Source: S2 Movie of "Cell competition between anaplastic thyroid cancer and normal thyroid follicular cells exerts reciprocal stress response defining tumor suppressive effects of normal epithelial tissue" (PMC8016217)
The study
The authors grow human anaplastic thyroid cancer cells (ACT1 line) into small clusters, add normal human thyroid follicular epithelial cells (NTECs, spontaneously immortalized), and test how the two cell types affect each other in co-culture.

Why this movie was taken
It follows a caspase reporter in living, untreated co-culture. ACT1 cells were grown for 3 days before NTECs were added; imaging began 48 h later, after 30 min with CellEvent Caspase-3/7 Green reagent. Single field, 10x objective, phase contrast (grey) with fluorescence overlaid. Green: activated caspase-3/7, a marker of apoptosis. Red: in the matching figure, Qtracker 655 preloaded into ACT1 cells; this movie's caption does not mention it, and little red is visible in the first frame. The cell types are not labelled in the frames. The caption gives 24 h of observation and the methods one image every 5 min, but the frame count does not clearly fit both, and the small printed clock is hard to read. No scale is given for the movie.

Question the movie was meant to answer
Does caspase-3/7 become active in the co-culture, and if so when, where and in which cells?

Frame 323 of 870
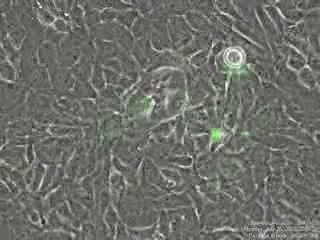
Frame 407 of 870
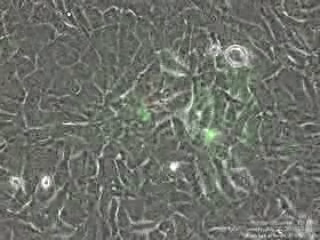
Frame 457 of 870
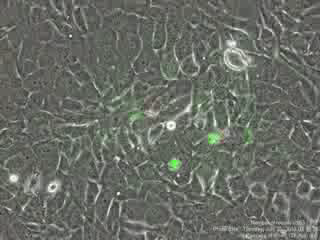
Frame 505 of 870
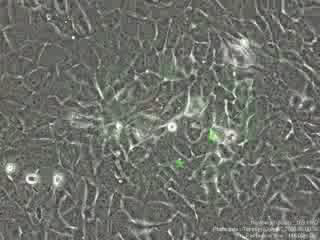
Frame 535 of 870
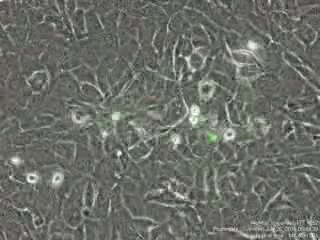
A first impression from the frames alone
A corpse's neighbour rounds up and hours later activates caspase itself. Seen: a pale body sits against the first caspase-positive corpse from about frame 348, swells into a granular round body by 497, tightens into a smooth sphere by 505-521 and separates from the corpse. On the contact sheets the same sphere can be followed almost without a gap toward the corner cluster, where it loses its ring outline as reporter strengthens by 720. The notes treat these as separate cells. If the track holds, one neighbour spends hours beside a corpse, rounds, then dies about 6 h later (about 1.7 min per frame). Inference: it could have engulfed corpse material and failed, received a slow death or detachment signal, or simply shared the same local stress.

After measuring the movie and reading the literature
Cell beside a corpse rounds, later turns green
One cell lying next to a dying cell rounded up and turned moderately green about five hours later, but two other rounded cells turned green without touching a bright dying cell, so this single case gives no evidence that contact was the cause.

The finding says that a cell touching the first isolated apoptotic corpse rounds up and activates caspase itself hours later. What can be tested came out against, or without support for, a role of the corpse; the decisive test, many matched cells with labelled corpses, cannot be run on this movie.

The sequence itself is partly there, in one cell. A bright caspase-positive corpse sits beside the island from about frame 297. At 477-497 a granular, blebbing body forms directly to its right and condenses into a small bright sphere by 505-523. It can be followed to 777. Its green, relative to its surroundings, rises gradually to +11 at 697-721 and +20 at 721-745. If three frames make one 5-min image, the delay is about 5-5.6 h.

Two parts fail. The pale patch from 348 has no outline and does not grow; the rounding structure appears at about 475, further right, and contracts inward. The cell does not clearly leave the corpse: centres stay 14-20 px apart from 501. Colour is refreshed mainly every 24 frames in large blocks, so timing is loose and some green may belong to neighbours.

Is contact needed? Two of five rounded cells that never came within 14 px of strong green still turned green, one after about 8 h as a sphere. Of six that did come that close, three turned green, including the focal cell, and three did not. That is no detectable difference, but the sample is far too small to exclude one. Against my reading, one of the three turned green within about 40 min of its touching neighbour, and another beside a green cluster. A second isolated corpse had no rounded cell within 32-47 px while bright. Many cells round in the same period.

I therefore favour shared local stress: normal cells beside the tumour island die at different times, and two lay together. The source paper describes blebbing, small round dead cells, rupture and caspase activity in this zone, but no corpse-neighbour pair. It says green cells become round afterwards; in the focal cell and one other, clear green came hours after rounding. Late caspase, rupture exposing DNA to the dye, or weak early signal lost in compression could each explain that, and none was tested.

Death spreading from dying cells is known in fly discs and proposed for hair follicles. What is left as new is one cell pair.

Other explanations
Rivals partly overlap; probabilities do not sum to 1.
1. Corpse-induced death by contact or short-range signal: about 12%. For: focal cell, and late green in tracks 13 and 22 next to green cells. Against: L and 12 without contact, no rounding at corpse 2, 3/6 against 2/5.
2. Failed engulfment: about 3%. For: adjacency. Against: corpse green stays outside, no green inclusion in the new sphere. Not tested with a label.
3. Detachment first, then caspase (anoikis-like), compatible with the best explanation: about 15%. For: round before clear green in the focal cell and L. Against: blebbing at 483-499; weak early caspase cannot be excluded.
4. Some or all green belongs to a neighbour or to colour blocks: about 20%. For: 16 px blocks, crowded green cluster, gradual rise. Against: block centred on the sphere at 721-745, about twice its surroundings; control sphere R stays between -2.5 and +6 by the same measure, though R lies farther from the cluster.
5. Mitotic rounding: under 5%; stays single and round for hours.
6. Tracking swap after about 657: about 10%.

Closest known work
Nearest opened: PMC3779319 (eLife 2013), apoptosis-induced apoptosis through Eiger/TNF and JNK in fly wing discs, with TNF-alpha in mouse hair follicles. Same: dying cells can cause more death. Differs: manipulated and tested, often at a distance; here one untested contact in a human co-culture.

PMC8016217 (source, opened): same cells, blebbing, rounding, rupture and caspase. Differs: states green first; no neighbour analysis.

PMC10588663 (opened): model of apoptosis spreading between neighbours in hair follicles. Differs: inferred from follicle lengths, no filmed pair.

Abstracts only: PMC4511643 (contact- and caspase-dependent competition in cell lines); PMC5712531 (epithelial engulfment of corpses).

Left as new: one cell pair, plus clear green hours after rounding in the focal cell and L. Neither establishes a mechanism.

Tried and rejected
Withdrawn from my first draft: the tally of 2 of 2 corpse-adjacent against 4-5 of 9 others. It judged contact only at birth; tracks 13 and 22 met green cells before turning green, so they are not non-contact cases. Track 17 counted as green there, but has no sustained local rise.

Rejected: pale patch as the same cell; separation as movement; green strand at (248,134), 409-473, as the rounding cell (a strand persists after the sphere forms); S1 as a caspase control (no reporter). Pre-rounding green at the focal cell's birth position was at most 9 units, so no strong caspase before rounding, but weak signal would be lost. Contact used bright green only (smoothed above 35, 14 px); faint corpses are missed. L's link across 633-653 has a tracker gap; the image series looks continuous by eye. Clock unreadable.

